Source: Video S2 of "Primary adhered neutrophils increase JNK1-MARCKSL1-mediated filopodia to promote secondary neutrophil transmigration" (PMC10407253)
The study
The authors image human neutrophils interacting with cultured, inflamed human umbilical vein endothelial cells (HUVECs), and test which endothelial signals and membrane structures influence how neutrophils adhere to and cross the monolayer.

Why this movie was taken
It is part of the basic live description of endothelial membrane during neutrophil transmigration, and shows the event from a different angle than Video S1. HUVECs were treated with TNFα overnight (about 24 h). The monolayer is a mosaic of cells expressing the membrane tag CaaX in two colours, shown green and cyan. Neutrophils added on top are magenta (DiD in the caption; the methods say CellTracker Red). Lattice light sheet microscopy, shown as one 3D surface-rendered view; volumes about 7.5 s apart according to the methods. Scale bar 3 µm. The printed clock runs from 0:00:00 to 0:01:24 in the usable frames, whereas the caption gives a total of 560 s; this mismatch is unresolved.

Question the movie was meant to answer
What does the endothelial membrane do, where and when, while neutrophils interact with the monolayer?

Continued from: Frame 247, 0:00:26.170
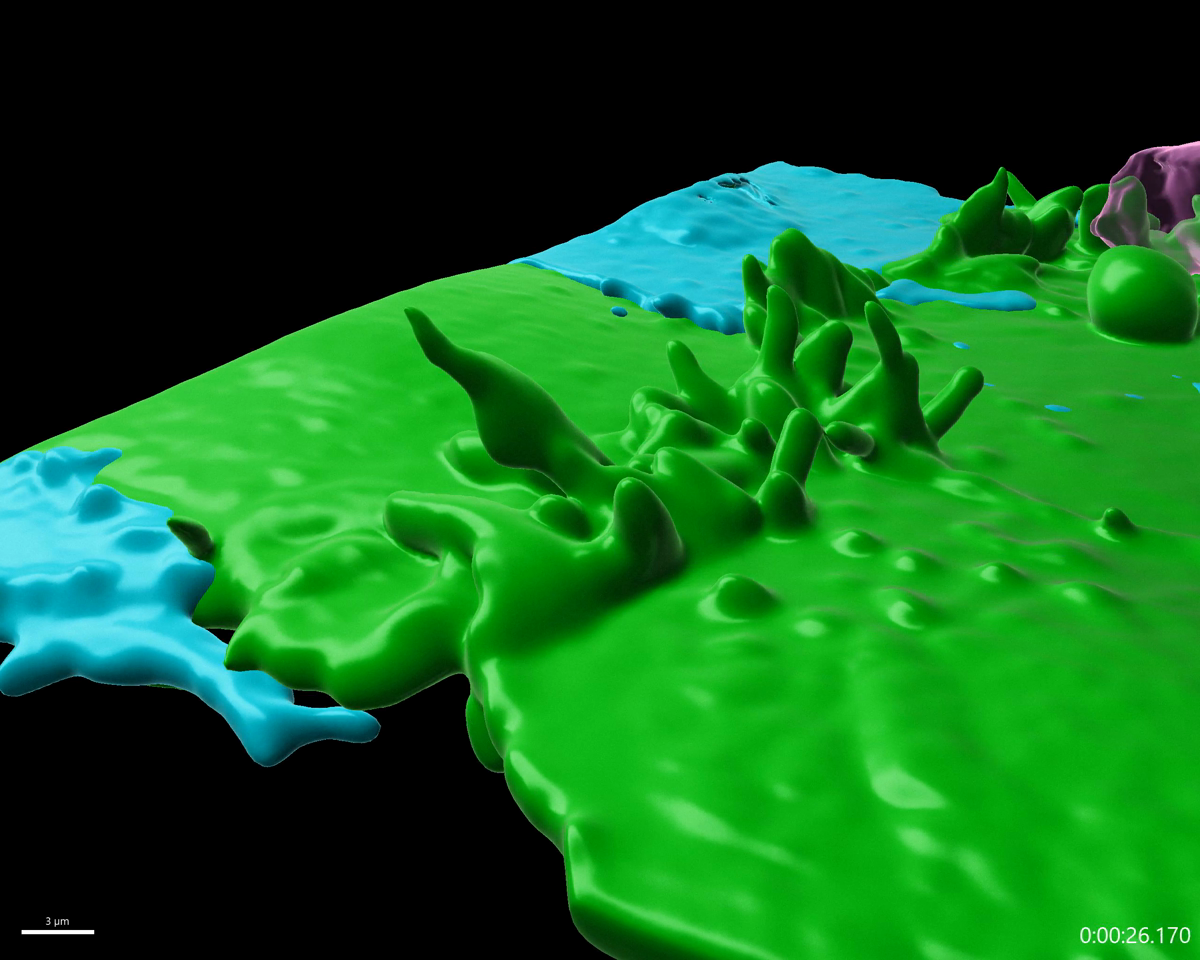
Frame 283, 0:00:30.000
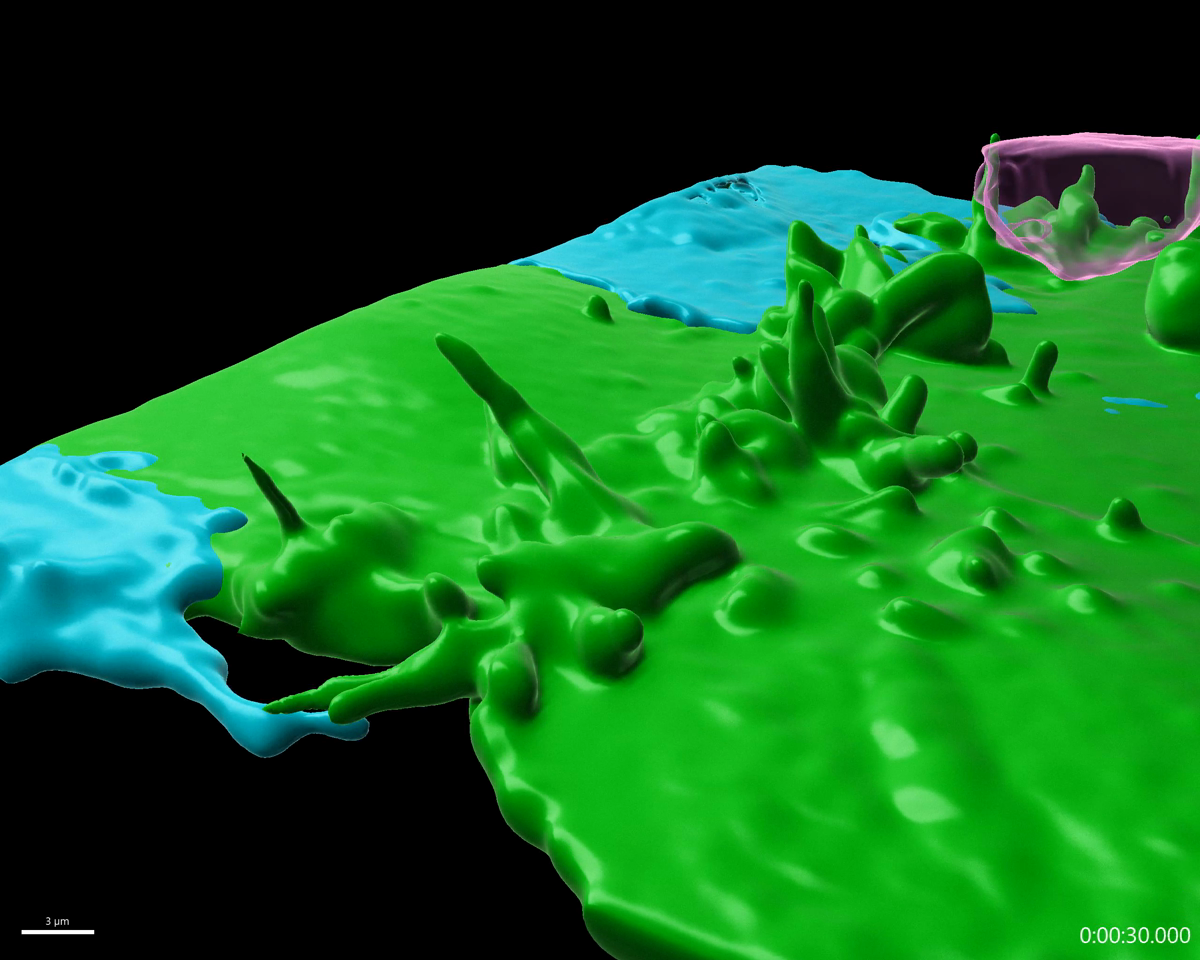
The two endothelial cells are probing each other across the notch rather than steadily sealing it, so my suggestion of resealing was premature. The edge of one cell pushes out a pointed process almost to its neighbour's tip, pulls it back to a stub, then extends it again as thin branches overlapping that tip. Meanwhile its low lamella folds up, settles and draws back, reopening space behind the new bridge. Such cycles, within roughly 25 s on the stretched clock, fit local actin protrusion and retraction; overlap here does not show a rebuilt junction.

The tall blade also collapses and regrows near the same site, suggesting a persistent hotspot of ruffling, still with no neutrophil visible on it.

The distant neutrophil moves several micrometres back into view, a plausible crawling speed. Endothelial fingers show through its outline, perhaps indenting it or standing behind it. Its flat, open top is probably cut by the imaged volume, so its earlier bowl shape may have been too.

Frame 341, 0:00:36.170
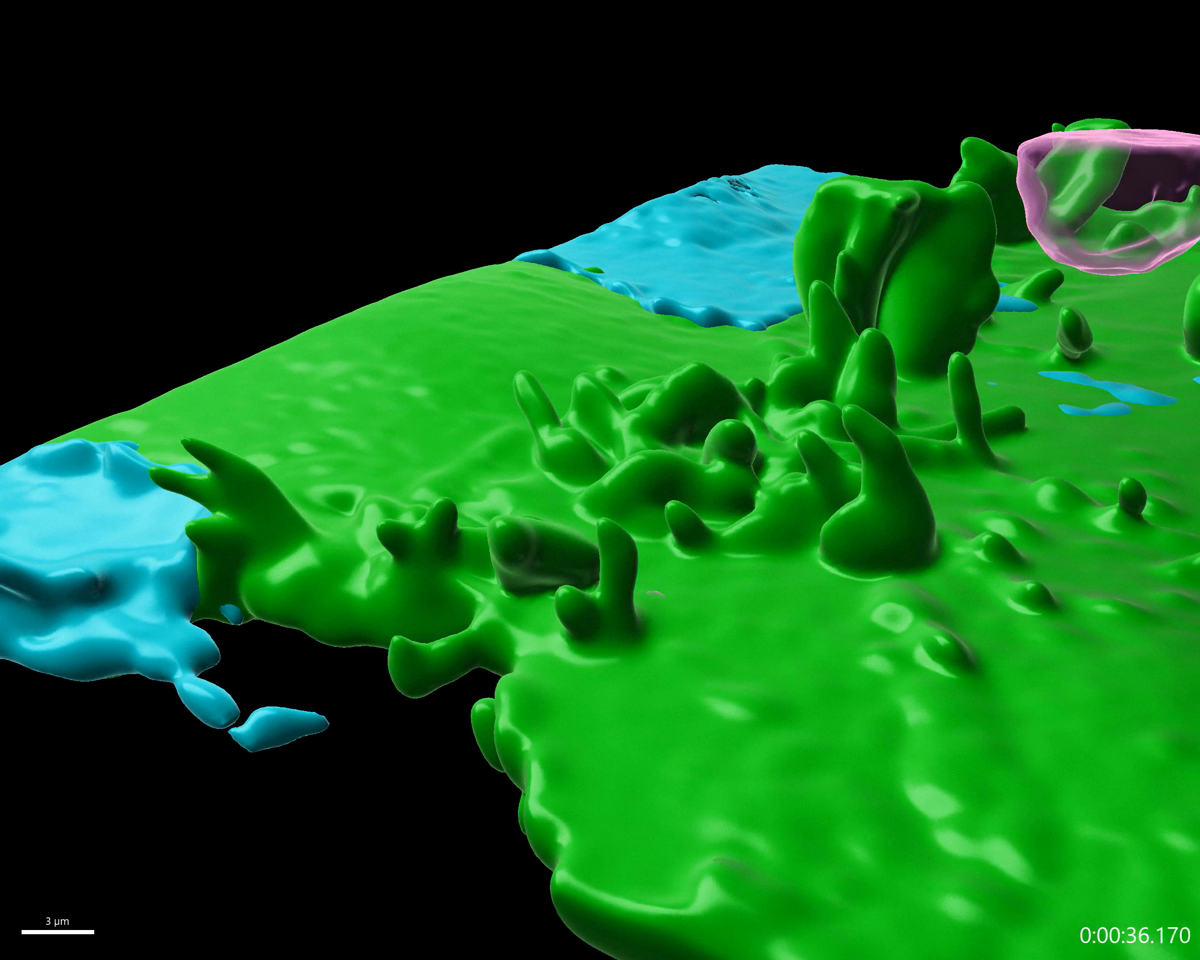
The endothelium is now concentrating its ruffling into one large sheet near the distant neutrophil, while its contact across the notch shifts position. A low rounded fold rises early in the interval into a curtain roughly 8 µm tall and wide, then stays up while changing shape, probably for over 20 s on the stretched clock. Earlier sheets collapsed sooner, so actin assembly is probably better sustained here. It stands beside the neutrophil rather than under it, so a local contact signal is possible but unproven.

At the notch, the bridging process holds on briefly, then retracts to a stub; the neighbour's tip then thins and appears to break, possibly because rendering loses a thin tether. Meanwhile the lamella behind sends branches over the neighbour's main edge. This supports shifting, exploratory contact rather than progressive sealing.

The former blade broadens, narrows and splits into short fingers, while a new stout finger rises from nearly smooth membrane nearby, with no neutrophil visible on either.

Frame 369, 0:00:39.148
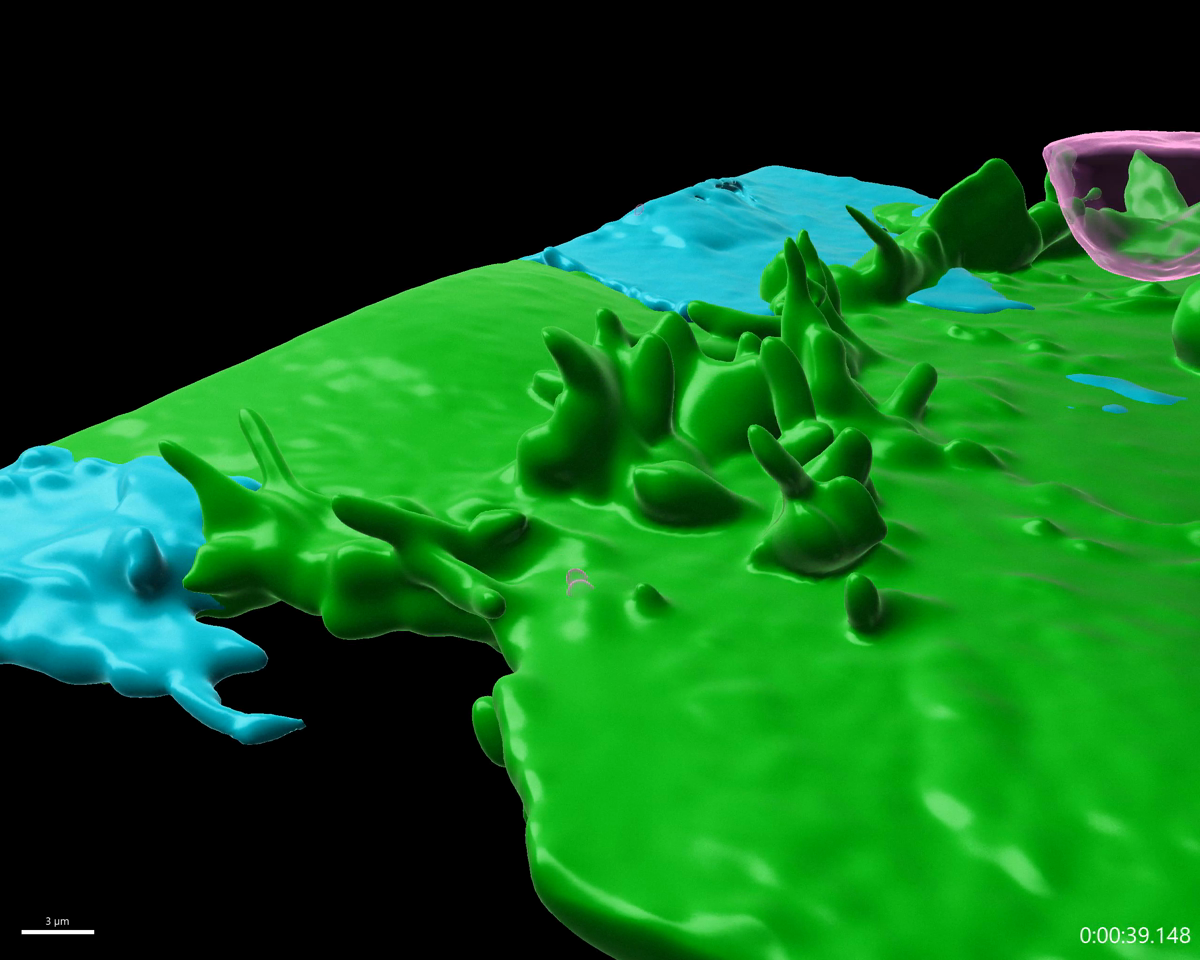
The endothelium is dismantling its largest ruffle while building many smaller protrusions across the older cluster. The 8 µm curtain first narrows and leans with its top curled, then breaks into spikes within about one volume and sinks to low folds, so its longer life did not make it a stable structure. A smaller angular sheet remains closer to the distant neutrophil, which has barely moved. In the cluster, low loops rise into fingers joined by a broad wall, then partly separate, probably as local actin assembly and disassembly redistribute membrane.

At the notch, the cell's bridging stub shortens and disappears, while its lamella keeps touching the neighbour and raises a thin finger. The neighbour's apparently broken tip is continuous again, which favours a thin tether missed by rendering over true breakage.

Tiny neutrophil-labelled rings emerge flush with the endothelium beside the notch and persist. They could be a cell below breaking through the rendered surface, or membrane left behind; they do not establish crossing.

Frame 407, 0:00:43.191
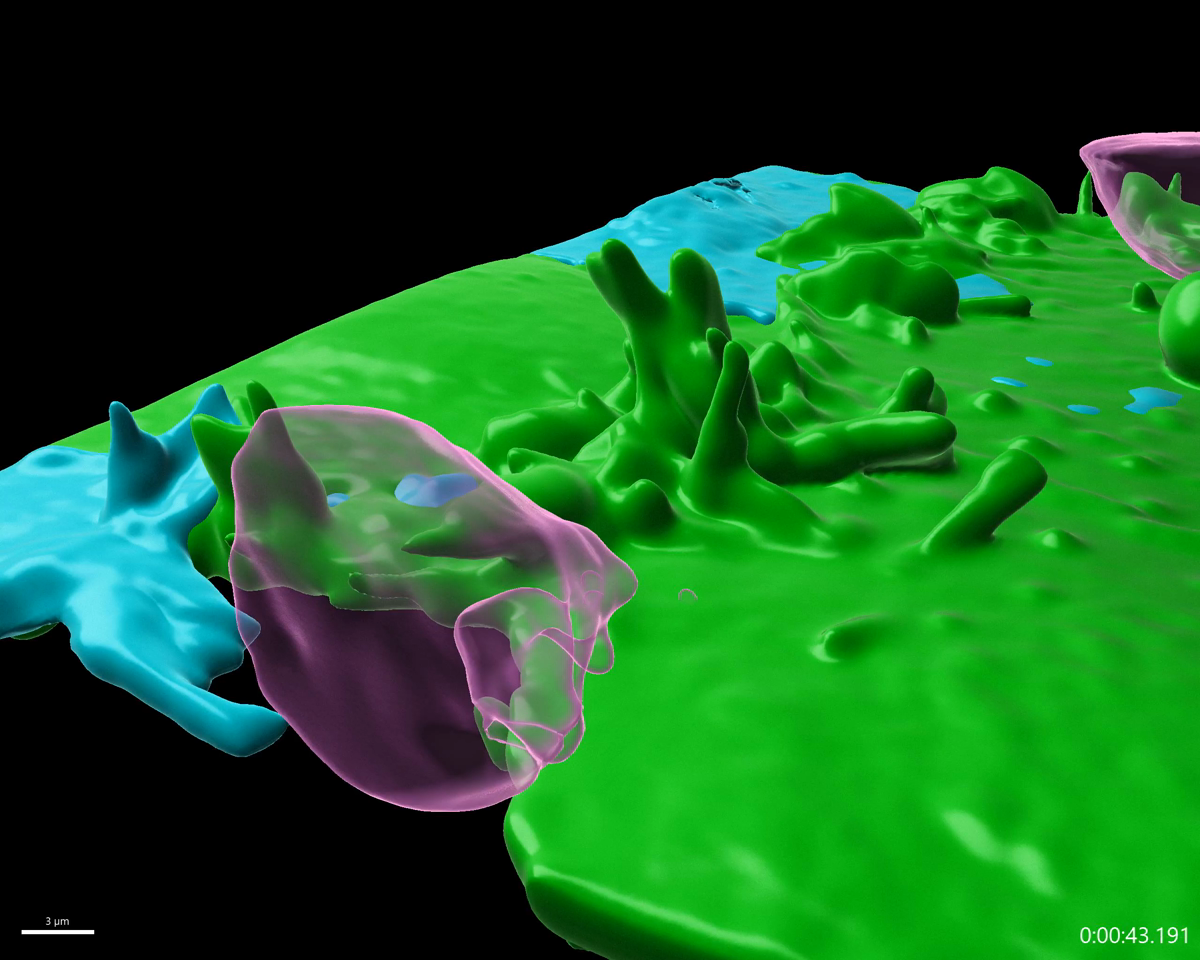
Another neutrophil has arrived over the junctional notch and the endothelial edge beside it. Its body, roughly 15 µm across, was absent one volume (about 7 s) earlier, and the distant neutrophil is still in view, so at least two cells are now above the monolayer. A full-sized body in one volume is too abrupt for visible squeezing up from below, so arrival from the fluid above seems likelier. Its membrane is looped and perforated on the side over the endothelial edge, perhaps thin lamellae, or a moving cell distorted while the volume was scanned; grip and descent are not shown.

The notch was already being remodelled before this arrival. The endothelial lamella flattened, formed shallow pits and let the neighbour's tag show through small openings, suggesting that the two cells overlap where the upper sheet is thin. Its upright process thickened into a knob against the neighbour, which then raised pointed processes of its own. A second arrival near this spot could mean a favoured site or a shared drift path.

The cluster, with no neutrophil visible on it, regroups into a tall forked process and long, low fingers, so this ruffling is not simply a response to the newcomer.

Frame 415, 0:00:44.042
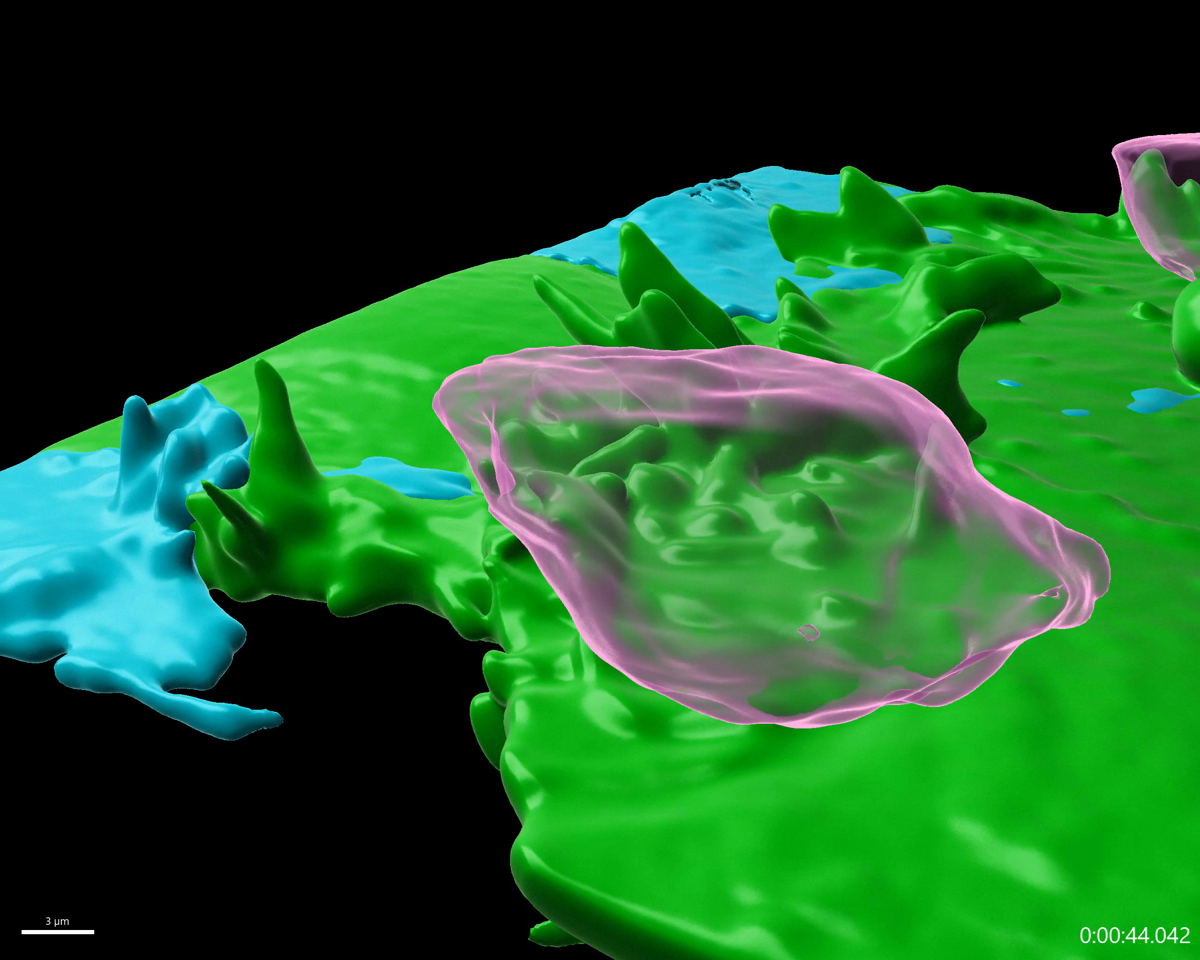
The neutrophil leaves the notch without crossing there and moves about 14 µm across the endothelium, onto the finger cluster, while the distant neutrophil barely moves. One volume, about 7 s, is too short for crawling, so loosely tethered drift or rolling is more likely. Its looped membrane therefore did not hold the endothelial edge firmly. An earlier neutrophil also appeared at this edge, then travelled over the cluster by much the same path, so shared drift could explain the second arrival as well as an attractive site.

Beneath the neutrophil, the tall forked process is replaced by low knobs; the cell's weight or contact may flatten it, but these processes also collapse unaided. Leaning fingers now rise around the cell without enclosing it as a cup.

At the uncovered notch, the gap remains. The endothelial arm is thick and knobbly, with a tall spike against its neighbour, whose own processes become lumpier, so both cells keep remodelling their contact.

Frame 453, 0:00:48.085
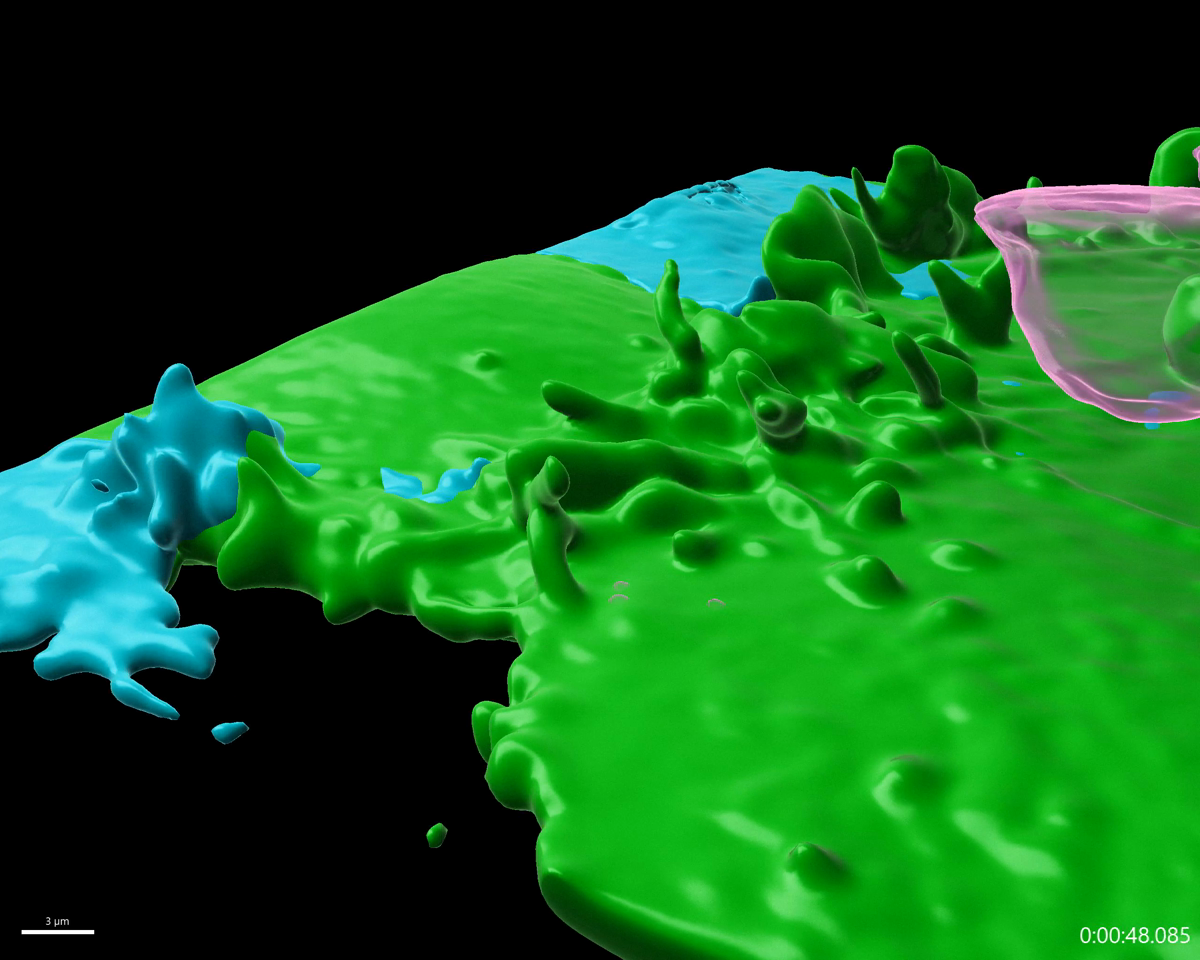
The neutrophil is sliding off the finger cluster and slowing down. It first travels roughly 10 µm within one volume, then in shorter steps, and barely moves at the end. This could be loosely tethered drift giving way to firmer adhesion, though perspective also shortens its apparent steps. The earlier, distant neutrophil lies just beyond it as a separate body and moves out of view, so the two are different cells. The tiny neutrophil-labelled rings near the notch stay put as the nearer cell leaves, so they are not its trailing edge; they may be left-behind membrane or a cell below.

The endothelium ruffles again where the cell has lifted away. Low knobs become a folded mound, then tall paired fingers, then many scattered short ones. The neutrophil also passes over a large fold farther back, and tall sheets stand there soon afterward, so flattening by contact is at most brief. New bumps appear on nearby smooth membrane too, including outside its path, which argues against a purely local contact response.

At the notch, the gap persists. Both cells extend thin processes that end as isolated fragments, probably tethers too thin to render or torn tips.

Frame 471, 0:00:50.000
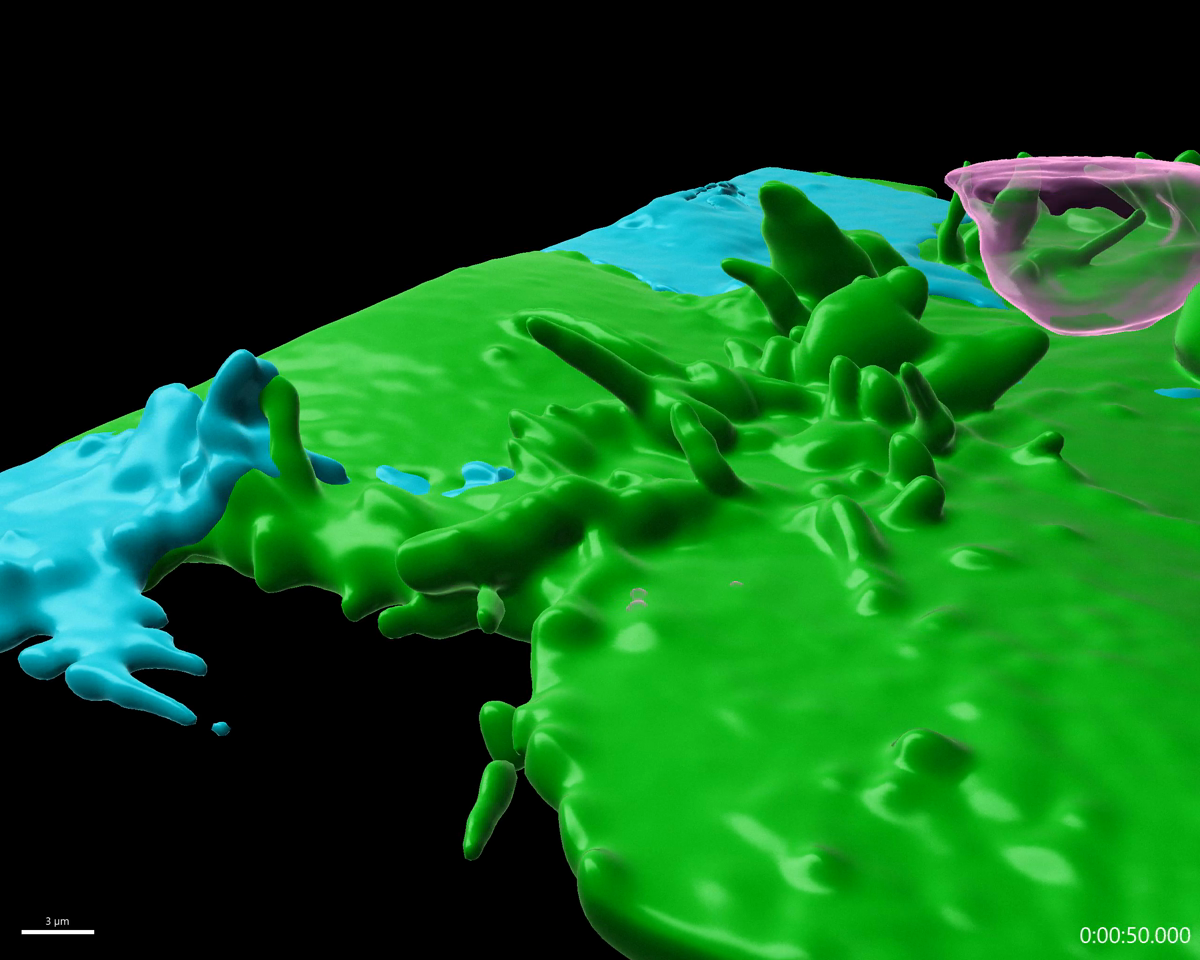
The endothelium rebuilds larger protrusions as the neutrophil moves farther away, so this ruffling continues without a cell overhead. In two steps, each probably one volume, the scattered short fingers reorganise into broad folds and long leaning fingers, probably by renewed actin assembly. The upright finger beside the notch gives way to a thick-headed process, then a ridge running along the edge; it may have toppled and fused. This ridge reaches over the notch margin without closing the gap.

The neutrophil retreats at least several micrometres in similar steps. That is at least 15 µm/min on the stretched clock, with more hidden by foreshortening, so crawling and slow drift both fit and firm adhesion is not established. Endothelial fingers show through its outline, but whether they indent it is unclear.

Opposing cells keep pushing at the notch: the endothelial arm raises a tall finger against its neighbour. Its detached speck becomes a rod about 4 µm long almost reaching the edge, while the neighbour's process extends toward its shrinking fragment. Both favour thin, unrendered tethers over torn tips. The tiny neutrophil-labelled rings persist, their source unresolved.

